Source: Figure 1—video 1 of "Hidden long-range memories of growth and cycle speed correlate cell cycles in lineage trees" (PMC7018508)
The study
The authors film cultured cells for days, track them by hand through successive divisions to build family trees, and use statistical models to ask how cell-cycle length is inherited and how growth and division are coordinated.

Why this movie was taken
It is one of three control recordings (replicate rep3) from which the trees were made. The cells are human neuroblastoma SH-EP TET21N, which carry a doxycycline-tunable MYCN gene; here they are untreated, so MYCN is high. They grow on collagen IV-coated slides at 37°C and 5% CO2. Single panel, widefield phase contrast (10x or 20x lens), greyscale, no fluorescent marker. The caption gives 75 h in total, 6 min per frame and 0.4 µm per pixel; the scale may refer to the original images and not to this 720 x 720 file. The file holds many repeated frames, so frame number does not convert directly to time. No clock or scale bar is visible in the frames supplied.

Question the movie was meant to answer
How long does each cell take from its birth to its own division, and how do these times compare between related cells and over the recording?

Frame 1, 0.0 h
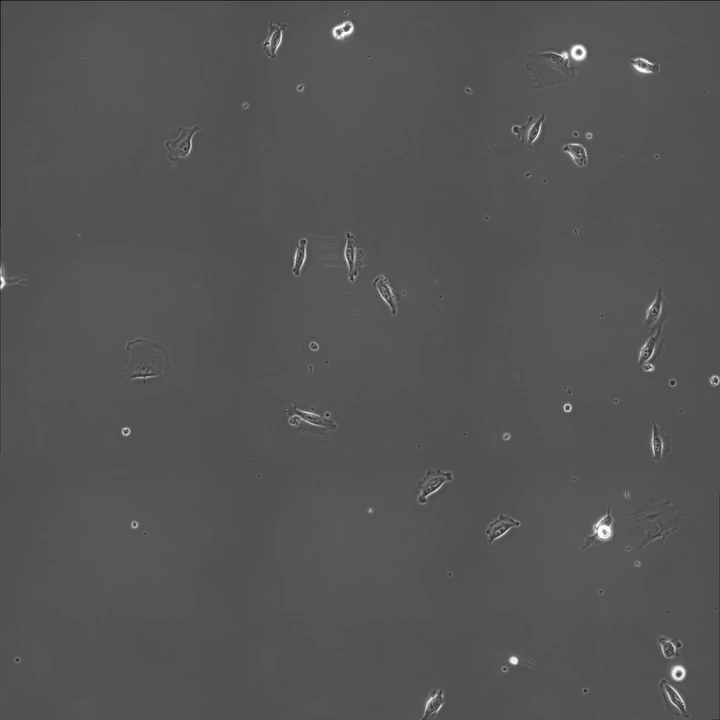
These are human neuroblastoma cells, each growing through G1, S and G2 before rounding up in mitosis and splitting into two daughters. MYCN, a transcription factor kept high here because no doxycycline has been added, is known to promote growth, ribosome production and cell-cycle entry. The experiment asks how much of a cell's cycle length is inherited from its mother or shared with its sister, and whether growth or division sets the pace. Phase contrast cannot show cycle stage within interphase, so rounding and splitting serve as the clock marks.

The culture is starting sparse, with roughly twenty attached cells, mostly well separated, so crowding should not yet limit growth. Most are spread as spindles or fans on the collagen IV, as expected in interphase. One very flat cell has a broad lamella, and a spindle cell with a ruffled edge has fine parallel lines behind it, probably retraction fibres left as it crawled sideways. A bright, rounded doublet near the top may be a cell finishing division, but single bright spheres could be mitotic, poorly attached or dying; one frame cannot decide. The founders' births were mostly unseen, so complete cycle times must come from their descendants.

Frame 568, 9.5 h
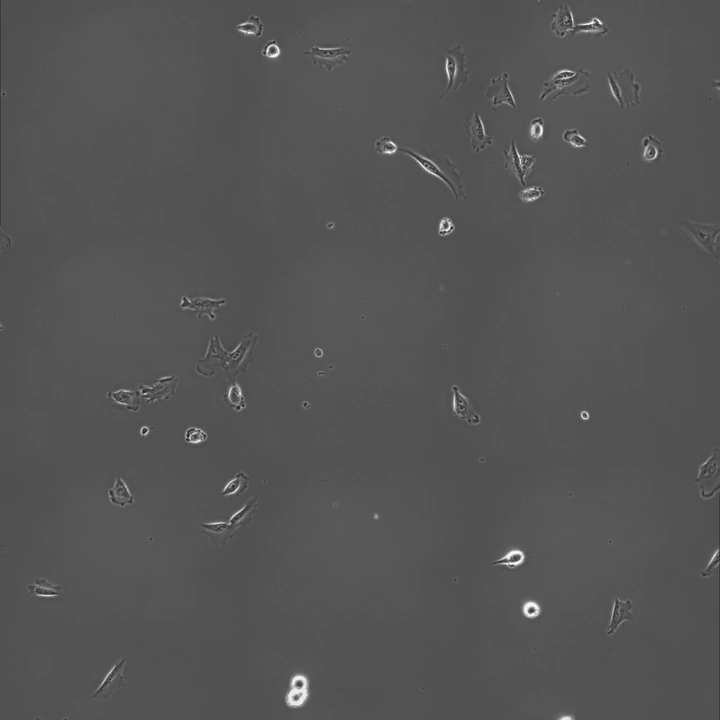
Cells arriving from suspension, as well as residents in mitosis, raise about twenty attached cells to roughly forty. Bright round cells appear on bare substrate about ten times in this interval, and several cleave soon after landing, so some are probably mitotic cells that came loose elsewhere; mitotic entry is known to dismantle focal adhesions (PMC9106588). At 2.1 h one lands beside the broad, flat cell and cleaves about half an hour later. The flat cell then rounds into the same mass within minutes, and by 4.5 h at least four small cells crawl apart there. This is probably two divisions, one of the resident and one of a stranger.

Near the top right, between about 5 and 6 h, drifting spheres and doublets gather on a spindle cell, form a bright clump and open into about nine spread cells. They came in separately, so closeness here does not show kinship.

Other cells are still interphase spindles, so divisions are not synchronous. The large bright doublet at the bottom shifts position, so it is loose, though it may be dividing. The earlier top doublet gave way to two spread cells, supporting a finishing division.

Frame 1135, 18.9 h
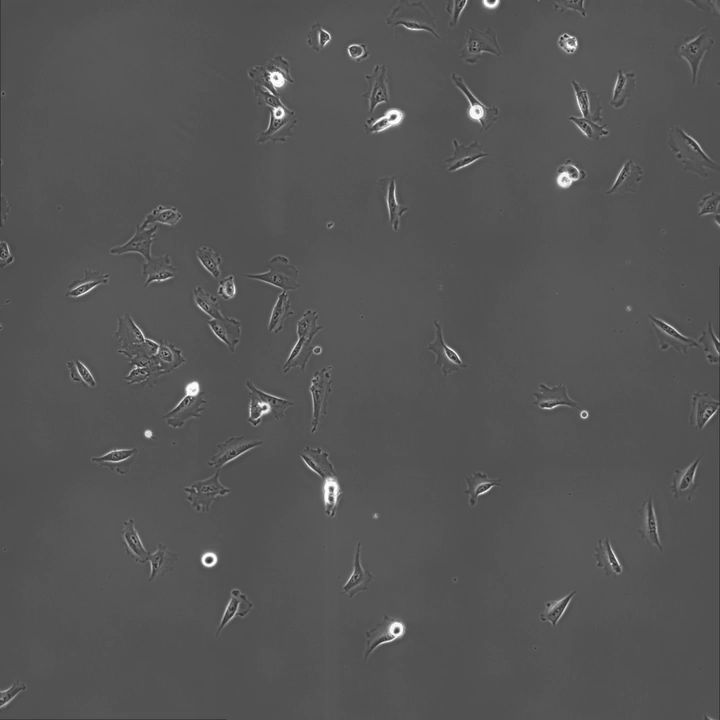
The population is expanding through asynchronous division and through arrivals: about forty attached cells have become roughly seventy. The rise alone is therefore not a division rate. On the left, a floating sphere lands on a spread cell at about 10 h and cleaves about an hour later, just as a bright three-lobed clump settles beside it. Spread cells then fill this area, as expected when integrins engage collagen IV, and a larger, looser group follows. Its members come from separate arrivals as well as divisions, so they need not share a recent mother.

A compact bright body stays within that group for at least two and a half hours while its neighbours crawl past and spread, and similar bodies cling to other cells. Mitosis usually lasts about an hour, so this body is probably poorly attached or dying.

The bottom doublet drifts on and leaves the field without spreading. Such floating cells can carry a branch out of one family's area and into another's. Open substrate remains, so crowding is unlikely to be slowing most cycles.

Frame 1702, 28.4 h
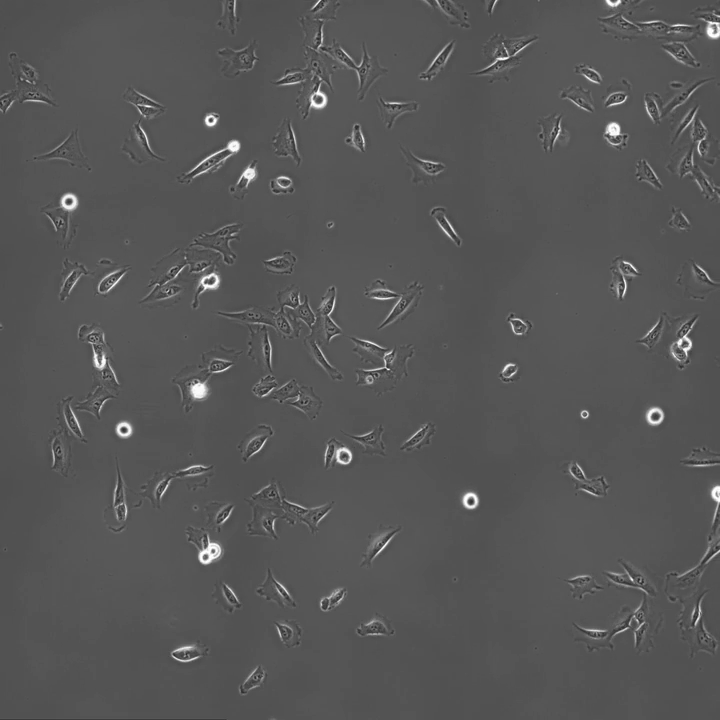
The culture is still proliferating asynchronously, and one cell now gives a near-complete view of the event that times each cycle. An isolated spindle cell right of centre stays spread for several hours, then rounds within about eight minutes at 26.5 h and cleaves about 48 minutes later. Its two small daughters ruffle at their outer ends as adhesions re-form, and pull apart over the next hour, entering early G1. Their birth can therefore be set at 27.3 h; their next divisions would give full cycle times, while their mother's birth remains unseen. A bright doublet at lower left is probably another division finishing.

The bright body in the left-hand group persists throughout, clinging to moving cells, which strengthens the reading that it is dying or poorly attached rather than mitotic.

About seventy attached cells have become more than a hundred, but others now occupy the formerly empty upper left, having crawled or settled there, so growth again mixes division with arrivals of unknown parentage. Contacts are multiplying in patches, yet open substrate leaves most cells room to spread and round up.

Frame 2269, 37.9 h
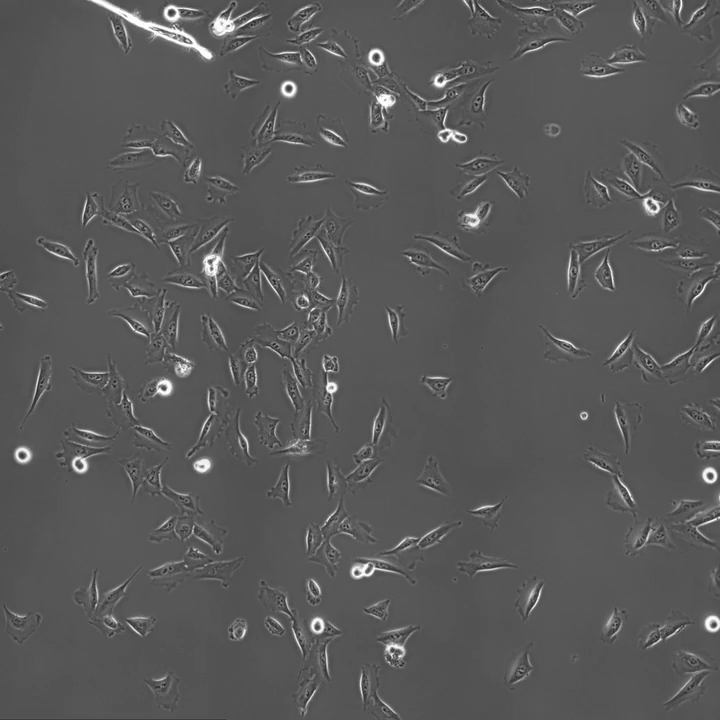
The culture keeps proliferating asynchronously, from just over a hundred attached cells to probably over 150, though arrivals still contribute. Below the left-hand group a bright sphere is followed by two small, ruffled cells side by side, which then spread and separate: very probably mitosis, then daughters rebuilding adhesions in early G1. Two tight bright doublets, one near the top and one low in the centre, may be in cytokinesis.

The persistent bright body in the left-hand group becomes lumpy, then dull and granular, and yields no visible daughters. This favours death over mere poor attachment, probably apoptosis with blebbing; a dead cell ends its branch without a cycle time.

Cells left of centre now form touching strands, but several still round up there, so contact has not visibly stopped division; whether it lengthens cycles cannot be judged here. The two daughters born right of centre crawl apart but can be followed: one stays alone on open substrate, while the other joins a small group of spindles. Both are still spread, and so in interphase, about ten and a half hours after their birth.

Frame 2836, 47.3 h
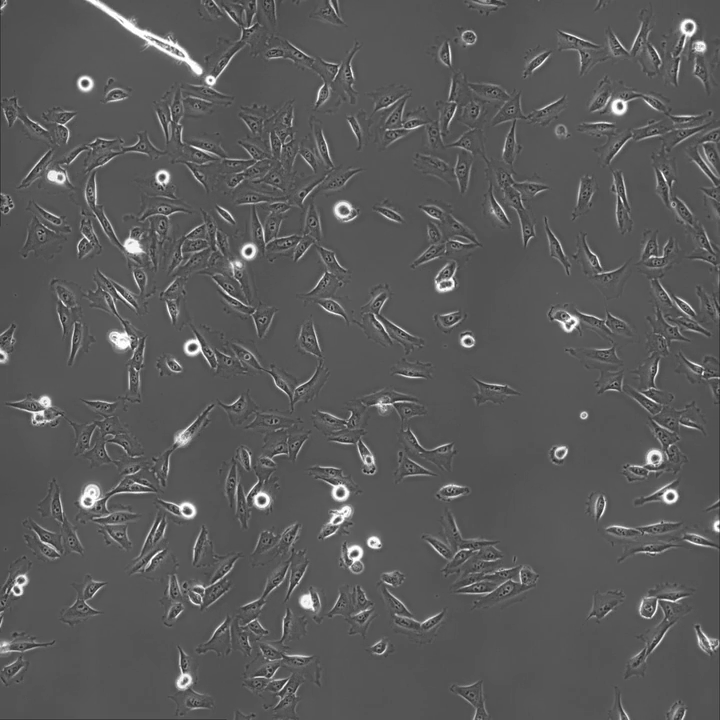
The culture keeps proliferating asynchronously, from about 150 attached cells to probably around 250, and two sisters now give nearly complete cycle times. Of the daughters born at 27.3 h, one rounds 14.8 h after birth, on open substrate. It stays round for over half an hour, then vanishes within eight minutes before cleaving, so it very probably lifted off with its mitotic adhesions weakened. This is direct support for detached mitotic cells as a source of floating spheres. Its sister, in contact with others, is still spread at 15.8 h and probably rounds at about 16.2 h.

Left of centre, a bright doublet gives way to two small, ruffled cells, very probably new daughters. Rounded cells and doublets remain roughly a tenth of the population, with no visible pause or burst. That is not a mitotic index, because dead and loosely attached cells are included. A granular body, probably a dead cell, stays on one living cell for most of the interval.

Crowding is now local: spindles pack side by side low in the centre and along the right, while open substrate remains nearby. Rounding continues at crowded sites, so contact is not blocking mitosis there, but whether it lengthens G1 needs many tracked sisters and cousins.

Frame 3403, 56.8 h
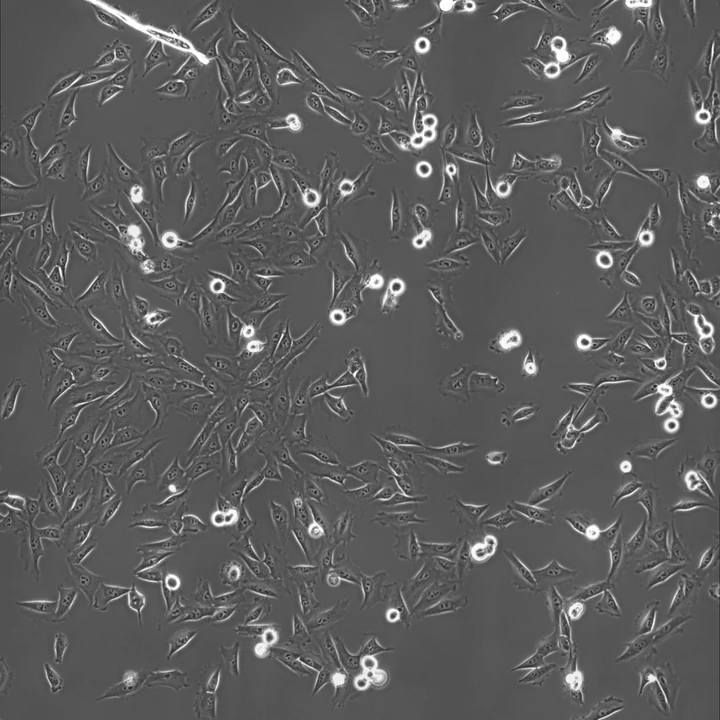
Division and migration together are closing gaps, and the left half is becoming a nearly continuous sheet. Attached cells have risen from about 250 to probably 350, arrivals included. The bare strip left of centre fills from both sides as spindles move in and pack along shared axes. Cells are also dividing at this front: an elongated doublet low in the gap gives way to spread cells, and later a small smooth pair appears nearby, probably new daughters.

Four neighbouring cells at the right margin of this patch are rounded together, and spread cells then occupy the area. They were probably mitotic; such timing would fit relatives with similar cycles, but chance or unrelated neighbours explain it equally well.

At the end, rounded cells are sparse inside the sheet and commoner around it and on the right. That could hint at longer cycles under crowding, but cells were rounding inside it shortly before, so one moment cannot show slowing. The granular debris in the upper part of the sheet persists, consistent with death.

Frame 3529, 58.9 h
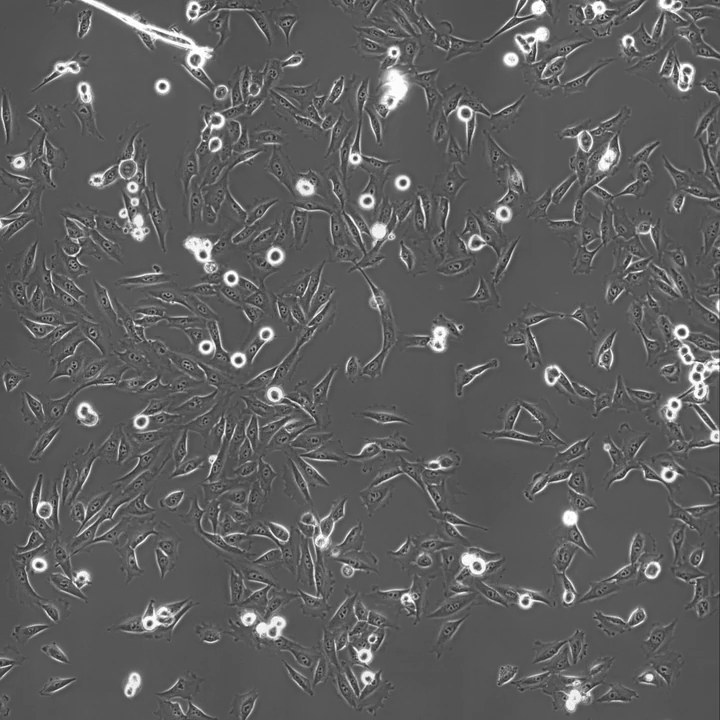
The cells are still dividing inside and around the patch, and one mitosis can be followed to its daughters. At the patch's inner edge, a round cell elongates, cleaves into a tight bright doublet, and becomes two small cells lying side by side as they respread, probably re-forming adhesions in early G1. On open substrate nearby, a second sphere also becomes a doublet and then flattens.

Rounding alone is a poor clock here. Two spheres within the patch appear to stay round throughout, and a cluster near the top tightens into a clump without yielding spread daughters; these are probably loosely attached or dying cells.

The patch is looser than my "nearly continuous sheet" suggested: cells curve around a hole that opens within it, while others stretch into a thin strand across the neighbouring gap. Adhesions there are evidently still dynamic. Several rounded cells now lie within the patch, weakening the hint of crowding-induced slowing, although not all are mitotic.

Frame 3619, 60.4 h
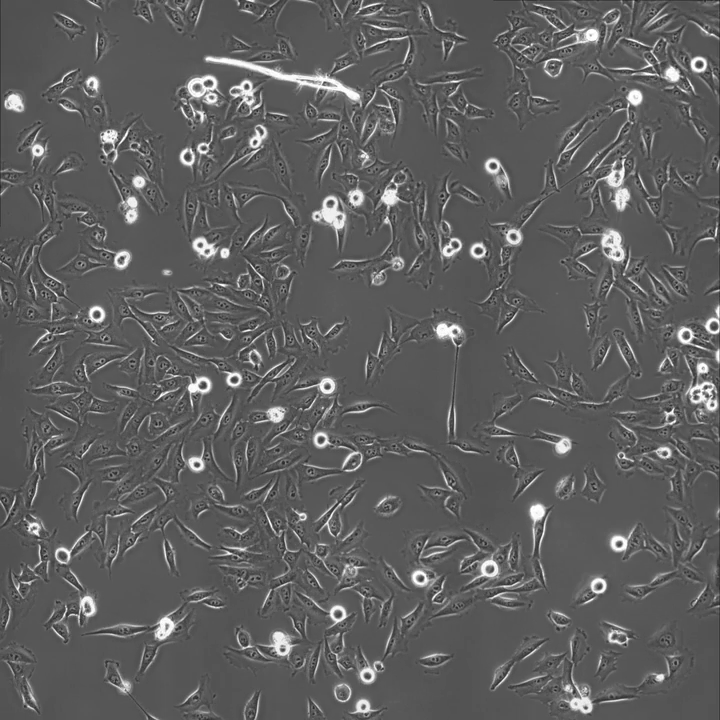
The cells are still dividing inside the dense patch, where several near neighbours complete mitosis close together. In its upper part, one sphere gives way to two flattening cells; another beside it cleaves into a doublet, then becomes two small, ruffled cells. Lower down, two more neighbouring spheres become doublets in turn, and small cells spread at their sites, probably daughters re-forming adhesions in early G1. Shared ancestry could explain this local timing, but so could chance. The upper two had rounded only about 45 and 70 minutes before cleaving. By contrast, the two spheres that stayed round through the previous interval have now lasted over three hours without cleaving and turn solidly bright, which supports death or loose attachment.

Cell migration opens the central gap again: the strand across it breaks and its ends separate. Nearby, a cell bearing a bright pair draws out into a long, thin process, probably because its ends stay adhered as its body moves away.

The bright clump at the patch's upper-left edge breaks up without producing spread daughters, fitting dead or loosely attached cells.

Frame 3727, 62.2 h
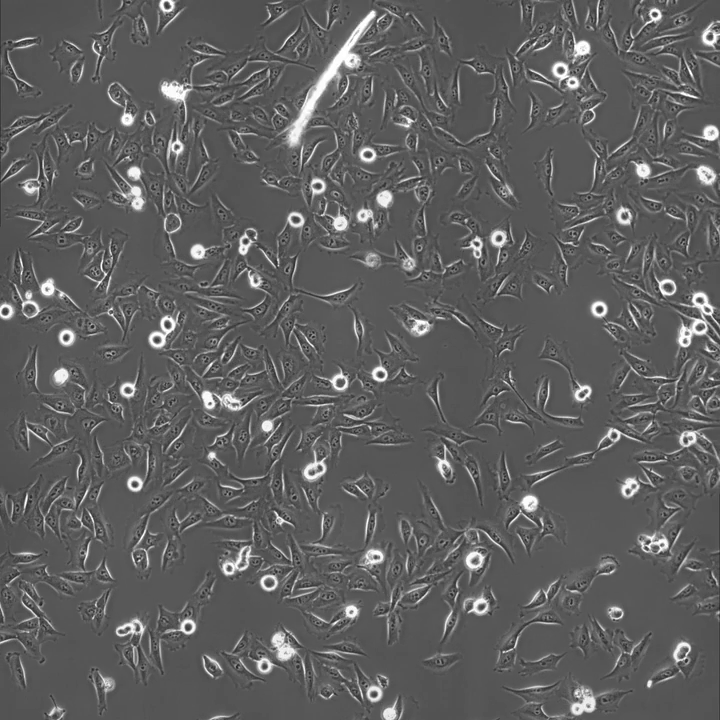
The cells keep dividing while migration and new daughters fill the bare ground above the dense patch, so crowding there is spreading without visibly blocking mitosis. At the patch's upper edge, one spread cell rounds, stays spherical, then gives way to a small ruffled body that is probably cleaving or beginning to respread. Just above it, another cell draws in, becomes a sphere and then a tight doublet, very probably cytokinesis. Farther up, an earlier doublet opens and spread cells take its place, as expected of daughters re-forming adhesions in early G1.

A sphere beside these cells stays round throughout, and nearby lumpy bodies yield no visible daughters, so they are probably dying or loosely attached. In the upper-left cluster, a long-lasting sphere ends bright and granular, which suggests death, though mitotic blebbing remains possible.

The cell with the long process loses it early, by retraction or breakage, but keeps its bright pair. That pair is probably attached debris rather than a mitotic figure.

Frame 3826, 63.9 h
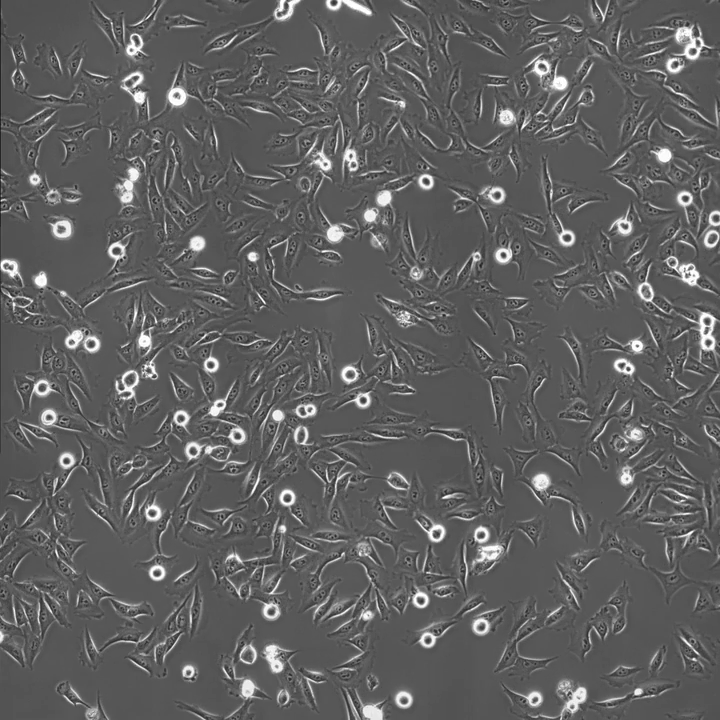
The cells are still dividing asynchronously at the dense patch's upper edge, where two neighbouring spheres cleave slightly out of step. The lower one elongates, splits, and yields small ruffled cells that flatten. The upper one becomes a tight doublet, whose members begin to ruffle only as the interval ends, probably re-forming adhesions in early G1. Such near-coincidence fits shared ancestry, but neighbours alone cannot show it.

Inside the patch, another sphere stays round for most of the interval before giving way to a paired, ruffled figure, probably a late cleavage. At the patch's left edge, a cell draws in between thin trailing processes and stays spherical, a probable mitotic entry still without visible daughters.

The granular body in the upper-left cluster is replaced by a smooth sphere, so my death reading is less secure: blebs may have withdrawn, or another cell may have rounded there. Several bright bodies persist without daughters, fitting dead or loosely attached cells.

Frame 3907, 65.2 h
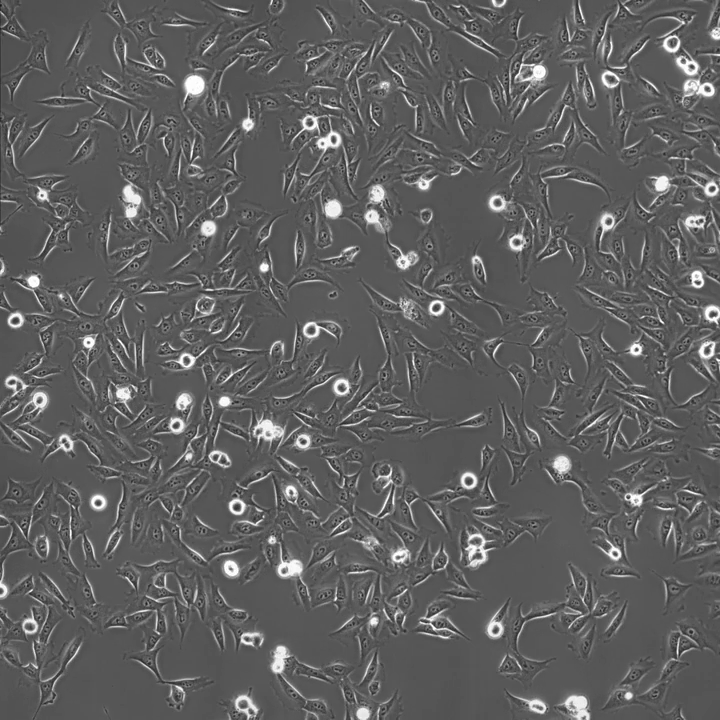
The cells are still completing mitosis throughout the left-hand patch, and several divisions now run through to flattening daughters. Low in the patch, two neighbouring spheres cleave into doublets and then ruffle and spread, one slightly behind the other, probably as new adhesions form in early G1. Higher up, of two spheres lying side by side, one splits and flattens while the other stays round before becoming a doublet and starting to spread. These small lags could reflect shared ancestry or chance.

The left-edge cell held between thin processes stays spherical for most of the interval, then elongates into a tight doublet, so its mitotic entry is now well supported. Its processes remain, probably as adhesive anchors that guide respreading.

An irregular bright clump inside the patch becomes lumpier without yielding clearly spread daughters; death or vigorous blebbing are both possible. Across the central gap, the bridging strand loses its far contact and ends freely, so migration is still reopening space despite the continuing divisions.

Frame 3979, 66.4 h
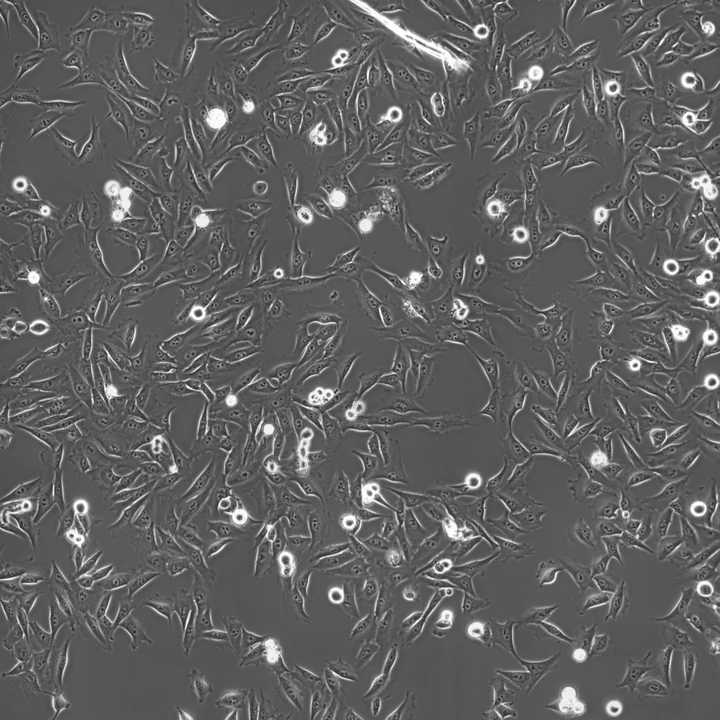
The patch's cells continue dividing asynchronously, but rounding now leads to differing outcomes. At the central hole's edge, a sphere splits and its small daughters flatten, probably re-forming adhesions. At the central gap's upper-left border, another sphere cleaves, then both halves ruffle beside a persistent granular cell. By the gap strand, a newly rounded cell stays spherical before narrowing into a doublet only at the end, very probably cytokinesis.

Just left of it, a cell that was a smooth sphere becomes lumpy, then resolves into several rounded lobes. Apoptotic blebbing is likely, though an abnormal multipolar division is possible; high MYCN is known to sensitise cells to apoptosis. Whether the lobes spread should decide it.

The earlier irregular clump breaks apart, leaving one bright body that does not spread and is probably dead. Nearby, one doublet flattens while another becomes a beaded chain, so close packing makes parentage ambiguous. Lower down, one of two adjacent spheres appears to cleave while the other stays round.

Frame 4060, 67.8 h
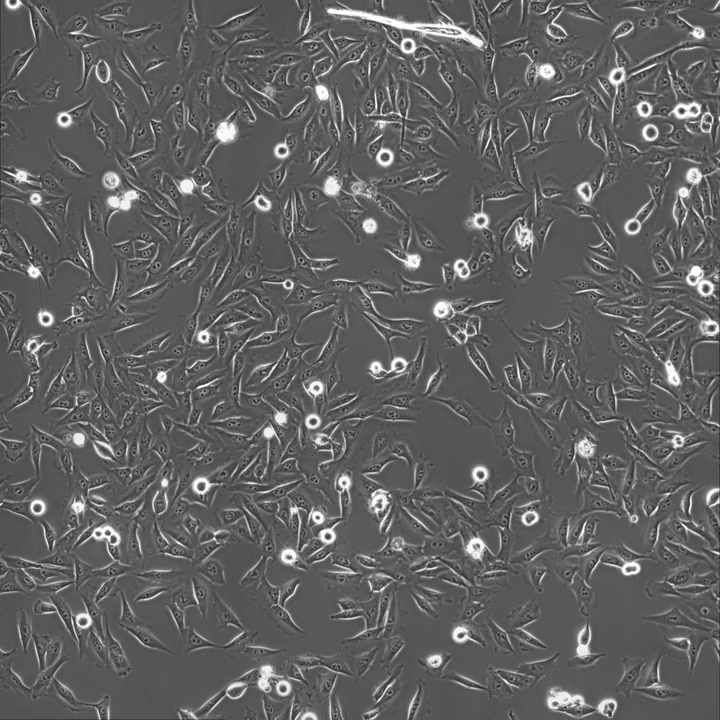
The patch's cells are still completing mitosis, and several rounded cells now resolve. The multilobed cell draws together into a single bright sphere that stays perched on a spread neighbour to the end of the interval. Its lobes never spread, which favours apoptotic blebbing over a multipolar division. The beaded chain, in contrast, flattens into small, closely packed cells, so it was probably daughters of neighbouring divisions beginning G1. The doublet by the gap strand leaves one small bright body rather than a clear pair, so cytokinesis there is doubtful.

Lower in the patch, a long-rounded cell becomes lumpy before cleaving and flattening, showing that a rough outline need not mean death. To its left, a newer sphere cleaves late and spreads quickly, while a neighbour above stays round. At the central hole's edge, however, a cell that stayed round for most of an hour ends as a granular, lobed mass without spread daughters, probably a blebbing, dying cell.

Spindle cells again reach across the central gap, so migration is now partly reclosing it.

